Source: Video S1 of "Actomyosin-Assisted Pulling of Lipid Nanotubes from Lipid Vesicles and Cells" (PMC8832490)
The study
The authors build a cell-free system from purified rabbit skeletal muscle actin and heavy meromyosin (HMM, a truncated, soluble myosin II that keeps its motor function). They use it to ask whether motor proteins can exert forces on the membranes of lipid vesicles and living cells.

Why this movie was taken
It is part of the basic description of the in vitro motility assay, before any vesicles or cells are added. HMM is immobilised on the substrate, and prepolymerised actin filaments are added with ATP. This is the standard, low-actin condition (0.5 to 20 nM), without the high concentration of extra unlabelled actin used in the paper's other variant. Single-panel confocal time series; orange is rhodamine-labelled actin (excitation 561 nm); HMM is not labelled. The movie opens with a title card. A clock in seconds is printed at top left and reads 39 s in the last frame; the frame interval is not stated. Scale bar 10 µm. Whether it was filmed at room temperature or 30 °C is not stated.

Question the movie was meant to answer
How do individual actin filaments behave on the HMM-coated surface at low actin concentration, and is there any order in their positions or directions?

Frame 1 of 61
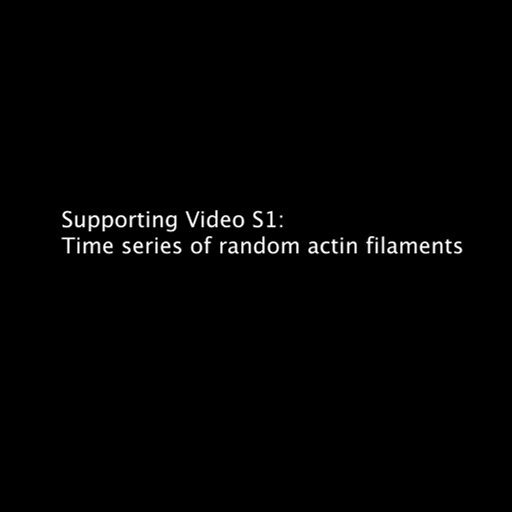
The system is a muscle motor turned upside down: HMM molecules are fixed to the substrate with their heads free, and rhodamine-labelled actin filaments rest on them in ATP solution. In the ATPase cycle known from other work, a head binds actin, swings its lever arm as phosphate is released, moves the filament by roughly 5-10 nm, then lets go when fresh ATP binds. Because actin is polar and HMM walks toward the barbed end, an anchored motor field should push each filament along its own axis with the pointed end leading, whatever the orientation of individual heads. Skeletal HMM spends only a small part of its cycle attached, so smooth gliding needs many heads acting in turn, and the free leading tip can swing between motors, which probably lets paths wander. At 0.5 to 20 nM actin, filaments should seldom meet, so the experiment probes single-filament behaviour and whether any shared position or direction arises without crowding.

No filament is visible yet, since this frame is only a title card. Its phrase "random actin filaments" gives the authors' description, not evidence; binding, gliding and disorder all remain to be judged from the frames that follow.

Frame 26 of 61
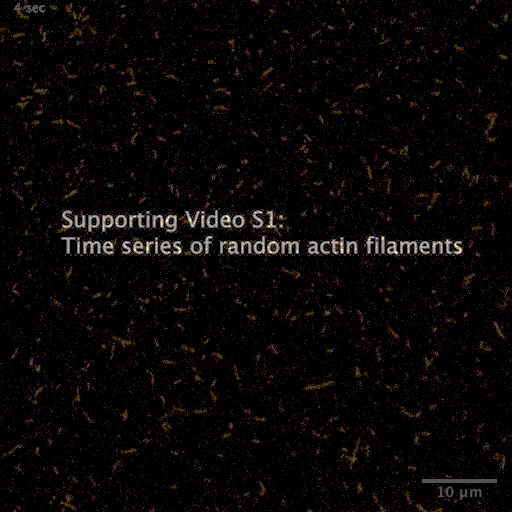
The HMM-coated surface now holds hundreds of separate actin filaments, with no obvious common direction or gathering into bundles or bands. Most are about 1-3 µm long, or several hundred to a thousand subunits. HMM heads probably hold them at the surface, since free filaments this short would diffuse out of the thin confocal section and blur. Most look nearly straight, as expected for actin with a persistence length of roughly 10 µm in other work; a few are bent, through thermal bending or uneven pushing by motors.

Random orientation fits filaments landing independently on motors that themselves point every way. Gliding cannot be judged yet: this is the first view of the filaments, at 4 s on the clock, and the fading title dims them.

My earlier "seldom meet" was too strong: neighbours lie only a few micrometres apart, so moving filaments should meet often, and the test is whether such encounters align them.

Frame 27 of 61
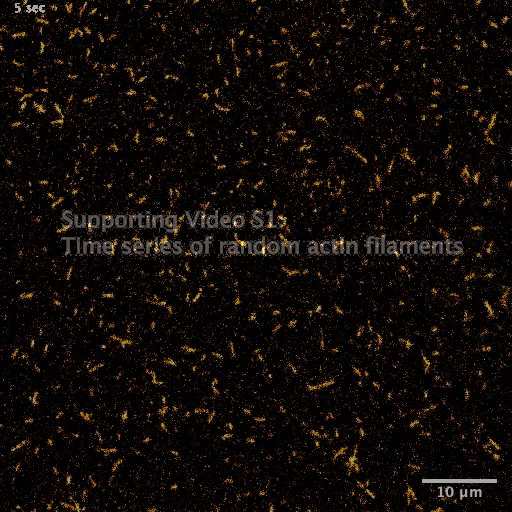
HMM now appears to be moving about half of the actin: between 4 and 5 s on the clock, much of the filament pattern is replaced, while roughly the other half of the filaments keep nearly the same place and shape, including one of the longest, in the lower half of the field. Those fixed filaments rule out a shift of the whole field, so the others must have glided, or detached and been replaced by filaments landing from solution.

Gliding is the likelier cause. Right of centre in the upper half, a filament about 3 µm long has probably advanced 2.4 µm, with its rear now near where its front was. Skeletal HMM drives actin at several µm/s in other work, a distance similar to the gap between neighbours, so most other matches stay uncertain and polarity is unmarked. The fixed ones are probably held by damaged heads that bind actin but no longer release with ATP, a known problem in this assay (PMC6494787).

Directions remain mixed, with no bundles or lanes. The stronger rhodamine signal comes from the title fading, not from more actin binding.

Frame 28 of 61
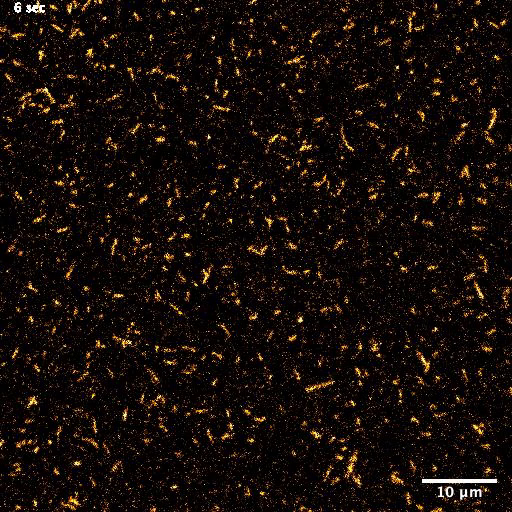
HMM is driving filaments lengthwise. The fairly long filament right of centre in the upper half lies about 2.3 µm further along its own path one second later. Its rear now sits near where its front was, and its front part has curved away. A straight filament near the right edge, below mid-height, moves by about 2.7 µm, also along its axis. Gliding is therefore about 2-3 µm/s, plausible for skeletal HMM, although at this frame interval many other neighbours could be confused.

The curve fits a free tip that swings by thermal motion until the next heads catch it, with the rest following its track. The long filament in the lower half stays put again, which supports a rigor-like hold by non-cycling heads.

Orientations remain mixed and filaments scattered across the field, so one more second of likely encounters has produced no visible alignment.

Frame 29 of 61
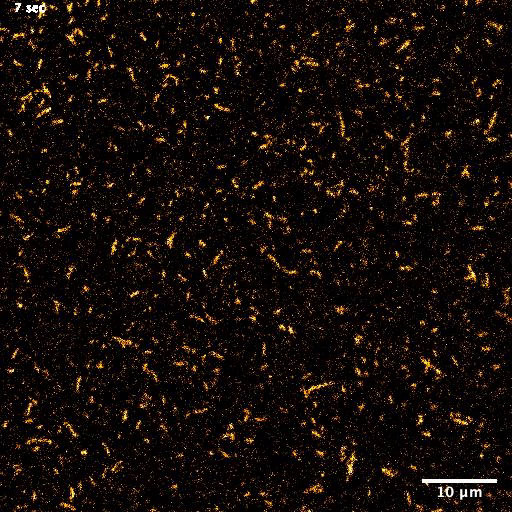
HMM is still driving filaments along their own axes, and one of them has run into a held neighbour. Near the right edge, the straight filament just below mid-height now lies about 2.5 µm further up, almost exactly along its previous line, and its rear overlaps a short filament lying across that line, which has kept its place since 5 s. Near the centre, a mover sliding down and right has reached another short held filament; the two together look like one long curve, so this shape need not be a bent filament. In the upper half, the filament followed earlier advances another 2.3 µm. These matches again give 2-3 µm/s.

The long filament in the lower half keeps its place for another second, yet it now bows slightly and one end looks hooked. It is therefore probably held at a few points by non-releasing heads while its free parts bend by thermal motion or working motors, although a short filament crossing that end could give the same hook.

Directions stay mixed, and no lanes or bundles have formed.

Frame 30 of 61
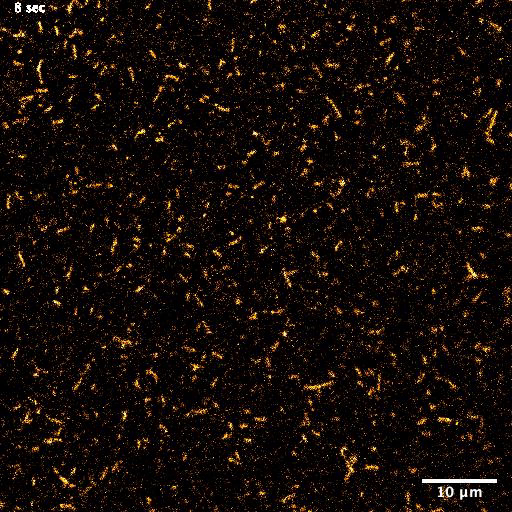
HMM keeps the moving filaments on the tracks their tips choose. In the upper half, right of centre, the nearly straight filament about 3 µm long has advanced another 2.5 µm in one second: its rear now sits where its tip was, and its front has turned aside. A shorter filament near the left edge shifts about 2 µm along its own axis. Two similar headings are too few to suggest order.

About half of the filaments keep both place and angle beside others that move, so the cause is probably local, such as non-releasing heads, rather than a general lack of ATP. The filament just below mid-height near the right edge joins them: after two seconds at about 2.7 µm/s it has almost stopped, still lying across the short held filament it reached a second ago. A stuck head there may have caught it, or the neighbour may hinder it; either way, a gliding filament can become a held one.

The long held filament has lost its hook, which fits either a swinging free end or a neighbour passing through. Orientations remain mixed.

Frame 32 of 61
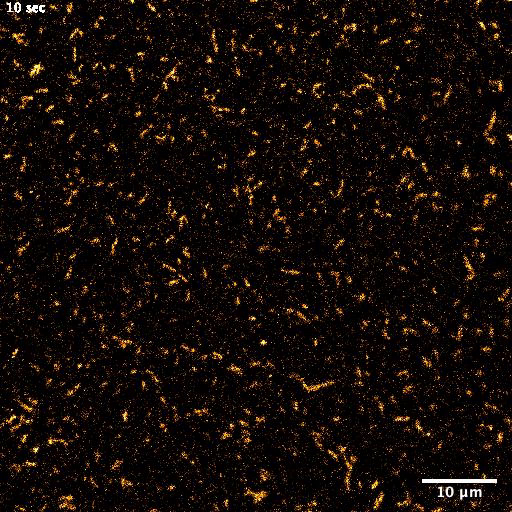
HMM keeps the working filaments gliding without a break, and one can now be followed through two successive seconds. Near the centre of the field, a short filament slides about 2.5 µm along its steep axis, then moves a similar distance while swinging to a shallower slant. Similar steps fit many heads acting in turn, and the turn fits steering by a free tip.

The long held filament again appears hooked at its left end, but its original part stays in place and does not shorten. The extra limb is therefore more likely a passing neighbour that touches or crosses it than a bent free end, which also weakens my earlier reading of the first hook.

The Y-shaped group near the bottom is not simply held. A short filament in one arm stays put, but the lower end of the stem has moved down by over 1 µm in two seconds, so that wavy filament is probably creeping past it, perhaps slowed by a few clinging heads. Another filament has probably glided to the group's top. Many scattered filaments keep their position and angle, consistent with local non-releasing heads. These apparent encounters leave filaments at different angles, and no bundles, lanes or common heading appear.

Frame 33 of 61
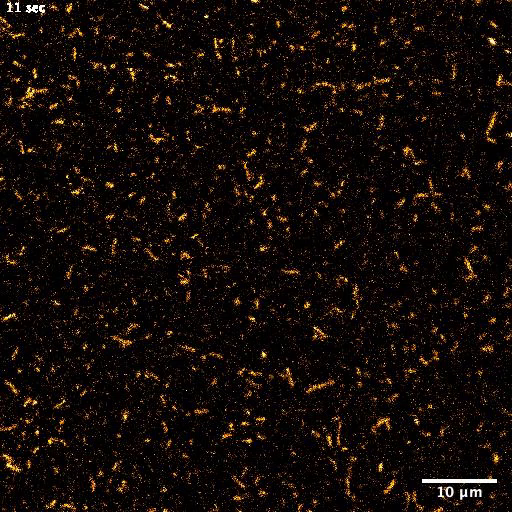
HMM keeps moving neighbours past held filaments without gathering them. The long held filament in the lower half has lost its left-hand limb, while its own body keeps the same place, angle and length. A short filament now lies just beyond that end at a steeper tilt. It is probably the limb, having glided 1-2 µm off while its free tip swung, which strengthens the reading of the hooks as passing filaments.

The Y near the bottom has come apart because the creeping filament is drawing its rear out of it: the stem now lies lower as a straighter filament about 4 µm long, and the short held one is left alone where an arm was. Working motors are probably pulling this filament against some drag, well below the 2-3 µm/s of its neighbours. Contact left no visible bundle, as expected without a crosslinker, though this sampling could miss brief deflections.

In the upper half, a mover now lies nearly end to end with a short held filament, but so isolated a case is probably chance. Elsewhere many short filaments remain fixed, and orientations stay mixed.

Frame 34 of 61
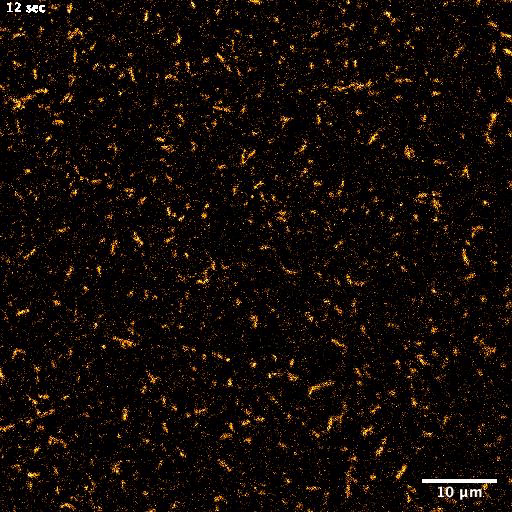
HMM continues to slide single filaments lengthwise at an unchanged pace. Near the left edge, just below mid-height, a short slanted filament has probably moved about 2 µm along its own axis. Near the lower right, another has probably advanced about 2.5 µm along its steeper axis. These matches fit the earlier 2-3 µm/s, so ATP does not appear to be running down.

The end-to-end pair in the upper half has already gone. The left-hand filament has probably glided about 2.8 µm to the right and closed the gap, so that its front now touches the short held filament, which has not moved. A pairing lost within a second supports chance rather than attraction or co-alignment.

The long held filament keeps its body in place while its left end turns slightly downward, without added length. This small bend fits a flexing free end, so passing neighbours may not explain every hook. The steep stem near the bottom keeps creeping down along its own axis, more slowly than the free gliders, and orientations stay mixed.

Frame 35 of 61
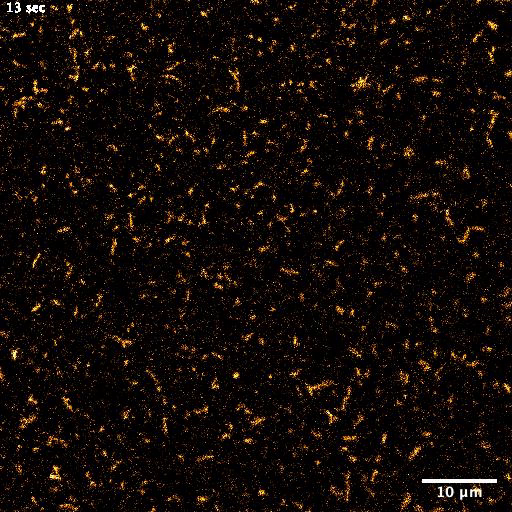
HMM keeps pushing filaments along their length. Just below the long held filament, what looked like one bent filament a second ago is now clearly two: a longer one, gliding upward by about 2-2.5 µm, and a short one of opposite tilt near its old rear. The short one can already be picked out beside the longer one at 11 and 12 s, so the bend was probably their overlap, and breakage need not be invoked. Near the lower right, another probably moves about 3 µm along its axis, so the 2-3 µm/s range may need a slightly higher upper end.

A hold also ends. Near the right edge, the filament that had nearly stopped across a short held neighbour since 7 s began to pull clear at 12 s and has now probably moved about 3 µm further up, while the neighbour stays. Its pause lasted about five seconds, far longer than a normal motor cycle but not permanent, so whatever caught it gave way while motors kept pulling.

The long held filament stays put, and the stem near the bottom still creeps. Headings remain mixed.

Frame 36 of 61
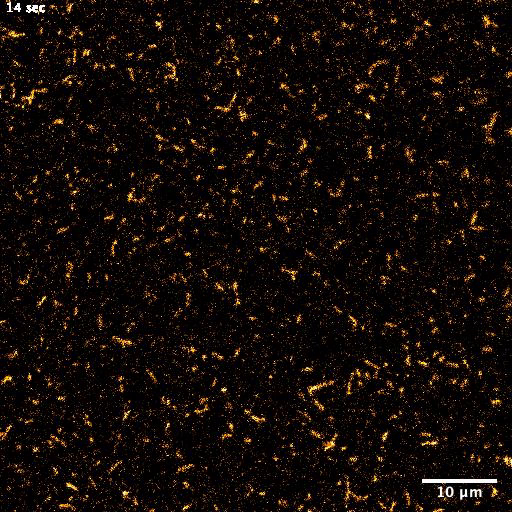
HMM keeps driving the filaments at the same pace, and a curved track forms from the tip backward. The longer filament beside the long held one, probably the mover from the last interval, slides another 2-2.5 µm lengthwise: its rear now sits near its former front, and the new front arches to the right. The body still follows the old line, so steering at a swinging tip again fits. The short, oppositely tilted filament near its old rear has probably glided 2-2.5 µm the other way, as a separate filament would.

In the upper half, a steep filament has probably descended nearly 3 µm to meet a roughly horizontal held one, making a V. Near the lower right, a slanted filament has probably turned almost parallel to a short held neighbour. These contrasting outcomes suggest no consistent alignment on meeting, though one-second sampling could miss a brief deflection. The long held filament remains in place, the bottom stem creeps on downward, and orientations across the field stay mixed.

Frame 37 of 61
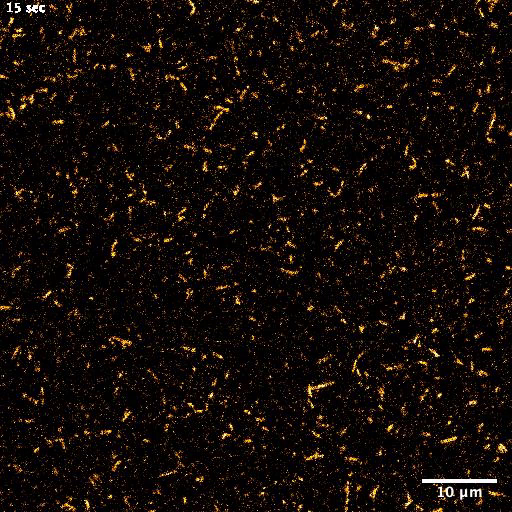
HMM carries mobile filaments past held ones without capturing or turning them into line, and both encounters from the last interval have now resolved. In the upper half, the steep filament that met the roughly horizontal held one now probably lies on its far side, about 2.8 µm further along a similar downward path, while the held one stays put. Near the lower right, the nearly parallel pair has separated: one has probably slid about 2.5 µm away and tilted slightly, leaving its partner in place. Parallel contact therefore gave no lasting attachment, as expected without a crosslinker and with motors pulling each filament independently.

Beside the long held filament, the curved mover probably advances another 2.5-3 µm, its rear near its former front. The held one has its left-hand hook again, and the separate short filament seen just below has disappeared, so a neighbour gliding up to that end fits better than bending. The bottom stem has continued down its own axis and now reaches the lower edge of the field. From 12 to 15 s it averages only about 0.6 µm/s, which suggests that a few clinging heads drag on it without stopping it. Headings are still mixed.

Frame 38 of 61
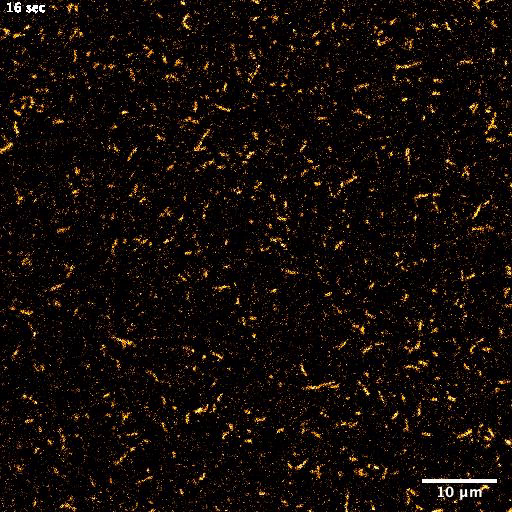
HMM keeps feeding filaments forward behind their tips, and the curved mover beside the long held filament can probably be followed for another second: its rear now lies at its former upper front, with its body laid out on a shallower slant about 3 µm further on. In the upper half, the descending filament likewise starts near its former lower tip, roughly 3 µm along its axis. Continued motion at similar speed argues that working heads still have enough ATP.

The held filament has lost its hook, and a short steep filament now lies just above its left end. It may be the hook after gliding past, which would favour a neighbour over a bent end, but that would need about 4 µm in one second, faster than most movers, so the match is uncertain. The held body looks longer, with a doubled right end, so one or more neighbours probably lie nearly parallel to it; whether this alignment lasts is untested.

The bottom stem's upper part has moved down with the rest and its front is leaving the field, so the whole filament is still creeping along its axis. Orientations elsewhere stay mixed.

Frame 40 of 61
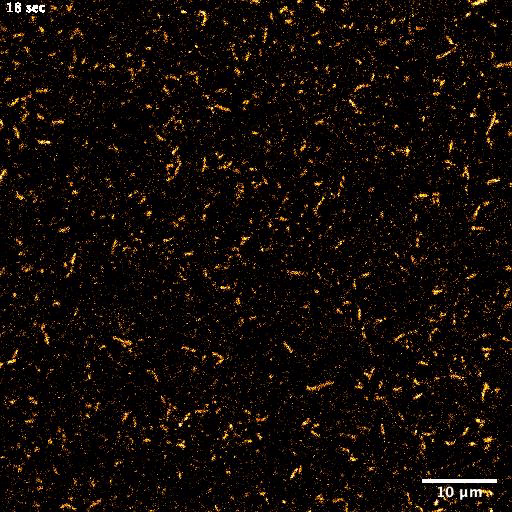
HMM turns a swinging tip into a track, and this shows most clearly near the upper edge, where one bent filament is probably being driven around a tight loop. Its arc occupies the loop's left side, then the bottom, then the right side, as if the body were following a tip that kept turning the same way. The radius is only about 1 µm, so motors must hold actin against its own stiffness. In the upper right, another filament probably advances about 3 µm with its rear at its former front, then 2-2.5 µm more while its front turns upward.

The parallel contact on the long held filament did not last: the extra right-hand length has gone, probably as a neighbour slid off. The short steep filament above its left end moved under 1 µm in the first second, then about 3 µm along its axis. If it is the same filament, holding can be brief, so some "held" filaments may only be paused. Orientations remain mixed.

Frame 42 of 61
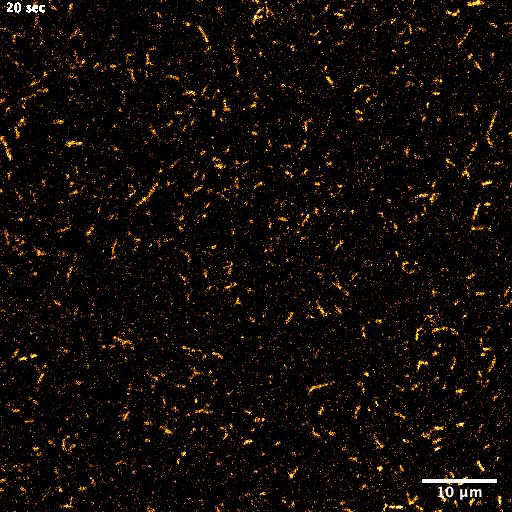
HMM does not trap the looping filament near the upper edge in its circle. It probably reaches the loop's left side again after one second, then leaves downward as a nearly straight filament about 3 µm long, with its rear near its former front. The curl is therefore a path set by the tip, and actin straightens once the tip takes another line.

Just above the centre-right clutter in the lower half, a roughly horizontal filament has probably moved rightward past a short held one; the arch they now make together is not good evidence for bending. A tight bent shape beside them, about 1 µm in radius, is seen only in this frame and could also be touching neighbours. The loop, followed through several positions, is the firmer evidence that tip steering can curl actin this tightly.

The long held filament stays put, its left end again bent slightly downward without added length, so flexing fits this time. Several filaments near the right edge also stay fixed. The steady pace suggests ATP is sufficient, and neither straight nor curved paths are shared by neighbours.

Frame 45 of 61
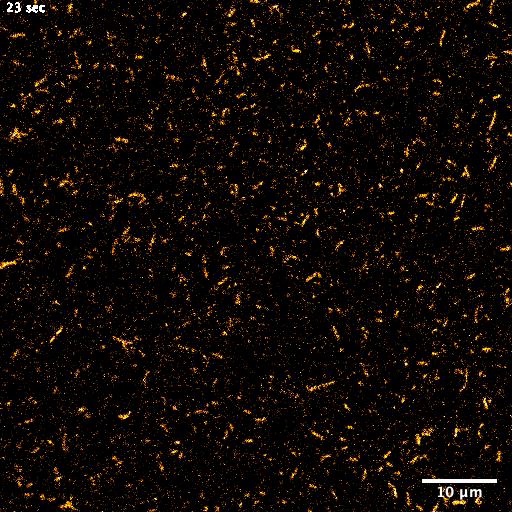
HMM carries single filaments several micrometres without a break. In the upper left, a short, roughly horizontal filament can be followed for three successive seconds. It glides rightward by about 1.7, 2.3 and 2.3 µm, so its pace is steady at roughly 2 µm/s. At the second step its front meets a short steep filament that stays in place, and the two briefly look like one arch; a second later the mover has gone by, still nearly straight, with its rear near its former front. It therefore passes a held neighbour with no visible deflection or loss of pace.

Below it, a longer slanted filament probably slides down and left by about 3 µm, then about 2 µm while turning upright, and is lost in the last second.

The tight bent shape in the lower half has gone, so it was also transient. The long held filament keeps its place while its bent left end straightens, consistent with flexing. Near the left edge, a neighbour now probably crosses a short held filament, making a star. Headings remain mixed, with no lanes.

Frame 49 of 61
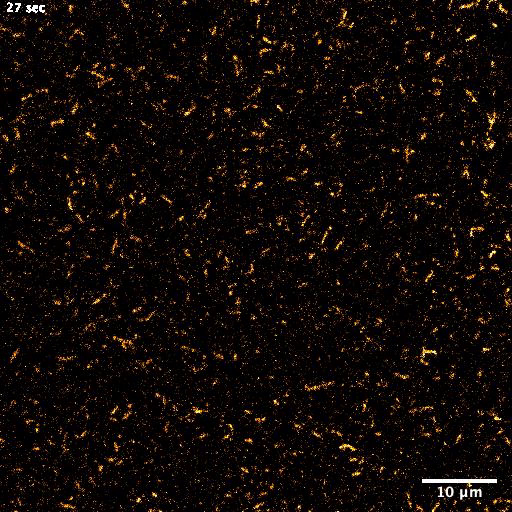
HMM carries individual filaments about 10 µm, several body lengths, over this interval with no sign of slowing. In the upper left a short filament, probably the one followed earlier, glides rightward and then more steeply upward for four more seconds at about 2.3-2.9 µm/s. A brighter one enters from the left edge and probably covers 2.5-4 µm each second on a path that steepens. Near the lower right, another probably climbs and swings left until it meets a short held filament, which adds a hook to its outline. A filament below it likewise turns from steep to nearly horizontal, heading left.

Each track bends gradually, and over several seconds a filament largely loses its starting direction. This fits small, random tip deflections adding up, and helps explain why no common heading develops: these paths diverge.

Holding also begins anew. Right of centre, a filament arrives at 26 s beside a short held one of similar slant and is still there a second later. The star near the left edge separates within a second, as expected for a crossing. The long held filament remains in place at 27 s, so its binding has outlasted many normal motor cycles.

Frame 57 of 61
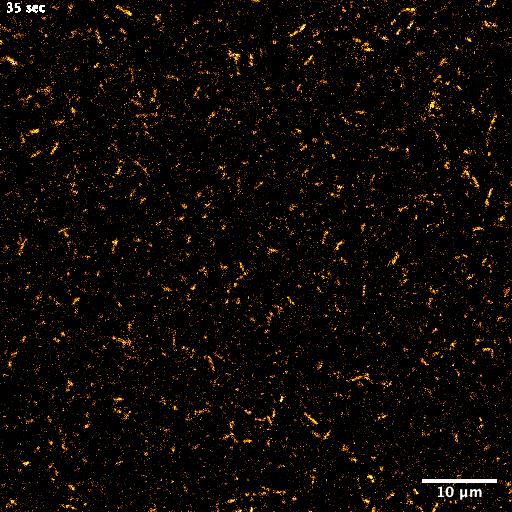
HMM has pulled the long held filament in the lower half free. It keeps its place and slant through 33 s; at 34 s it lies about 2 µm to the right, still almost in line with its old axis, and at 35 s another 3.5 µm or so on, leaving its old site empty. The intermediate position makes this very probably the same filament gliding off at the usual pace rather than a passing neighbour. The hold lasted nearly 30 s but was not permanent, so my rigor-like reading needs softening: probably one or a few stuck heads gave way under the pull of working motors, and the filament then moved at normal speed because those motors had been active beneath it all along.

Other holds persist, including two short parallel filaments right of centre, both still in place and angle, one of them caught only at 26 s. In the upper right, neighbours briefly form a side-by-side pair and then a small ring beside a held filament, but that arrangement is gone a second later. Contact thus still produces no lasting alignment, and orientations remain mixed.

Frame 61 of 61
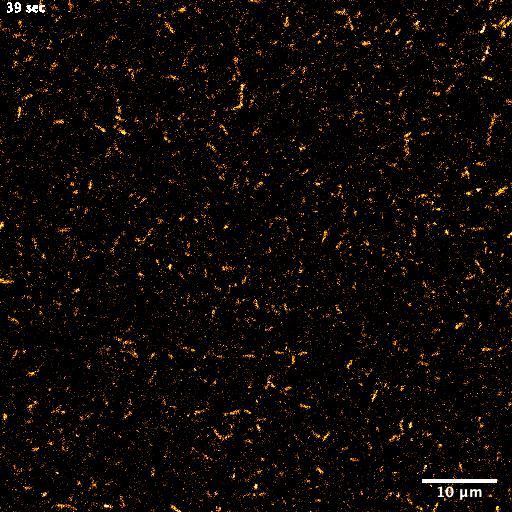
HMM is still driving the filaments at 39 s without visible slowing, so ATP probably remains sufficient. The long filament freed at 34 s probably glided on through 38 s, curving from its old axis to a steep downward path, so it behaves like any other mover once released. In the upper left, two neighbours probably glide rightward at roughly 1.5-3.5 µm/s, passing a short held filament. At 38 s all three lie almost end to end, but a second later the movers have gone on with a downward tilt and the held one remains. This pair shares a path for about two seconds, though one case fits chance better than alignment. Just left of centre in the upper half, a steep filament probably descends about 3.5 µm, its rear near its former front and its new front hooked aside, as tip steering predicts.

The steep filament near the right edge and the short parallel pair right of centre stay held, so local non-releasing heads still fit. At this actin density, motors give lasting motion but no visible lasting order: filaments meet, part and keep mixed headings.

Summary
Surface-fixed HMM heads pull on actin in turn, using ATP to bind, swing and release. Because actin is polar, they should drive each filament along its own axis with the pointed end leading; the movie shows lengthwise gliding, but polarity is unlabelled. From 4 s, hundreds of mostly 1-3 µm filaments lie scattered at mixed angles. Roughly half to two thirds move, and matched ones give about 2-3 µm/s, sometimes more, still without visible slowing at 39 s, so ATP probably stays sufficient. Bodies follow their tips: a filament curves and advances at 13-16 s, and another probably loops at 16-19 s, then leaves nearly straight. Several tracks lose their starting direction over a few seconds.

Between a third and a half of the filaments are fixed in any second, probably on heads that do not release. Holds begin and end: one filament stops at 7 s and pulls free at 12-13 s, another is caught at 26 s, and the long one holds through 33 s, then glides off along its own axis. One filament creeps at only about 0.6 µm/s. A steep one near the right edge is still held at 39 s. Mobile filaments meet or pass others, and most separate within seconds.

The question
At this density, individual filaments glide lengthwise along wandering paths while many others stay held, and there is no lasting order in position or direction. Frames 26-31 and 35-38 show the gliding, 38-42 the curling, and 45-49 the longer, diverging tracks. Frames 28, 40 and 61 show mixed orientations without bundles or lanes. Brief pairs, such as the end-to-end group at 38 s, soon part.

The movie answers clearly that no large-scale order is visible within 39 s. A field-wide alignment score (0 for random, 1 for parallel) stays near 0.01-0.06, against 0.12-0.22 in a companion movie of the assay where filaments visibly stream together, and movers show no significant common heading. About 0.05 filaments are seen per µm², roughly a hundredfold below the 5 per µm² at which an actomyosin assay begins to form polar clusters (PMC5489493). It answers only partly for single filaments: one-second sampling makes many matches probable rather than certain and misses brief deflections, so weak local alignment remains possible.

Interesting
First, held and gliding filaments coexist, and holds can start, slow a filament or give way after 5 to nearly 30 s. Damaged heads may act as tethers that working motors can break; adding a trace of a long-binding mutant myosin makes gliding intermittent in other work (PMC5524339). The coexistence is certain, the cause is not. Removing inactive HMM by spinning it with actin and ATP, or blocking it with unlabelled actin, should raise the moving fraction (PMC6494787).

Second, at least one filament bends to about 1 µm radius, far below actin's roughly 10 µm persistence length, then straightens. Tip swinging between motors could set this curvature; a local tether could also do so. Other sharp bends were a mover touching a held neighbour, so single frames can mislead. Varying HMM density with faster imaging would show whether path persistence and tight loops change together.

Third, rhodamine-actin looks dimmer and somewhat sparser late in the movie. Filaments held in place throughout lose about a third of their brightness between 6 and 39 s, so bleaching, perhaps with slow defocus, probably explains most of it; breakage or detachment is not needed but not excluded. Compare continuous with intermittent illumination, and measure filament lengths with and without ATP.

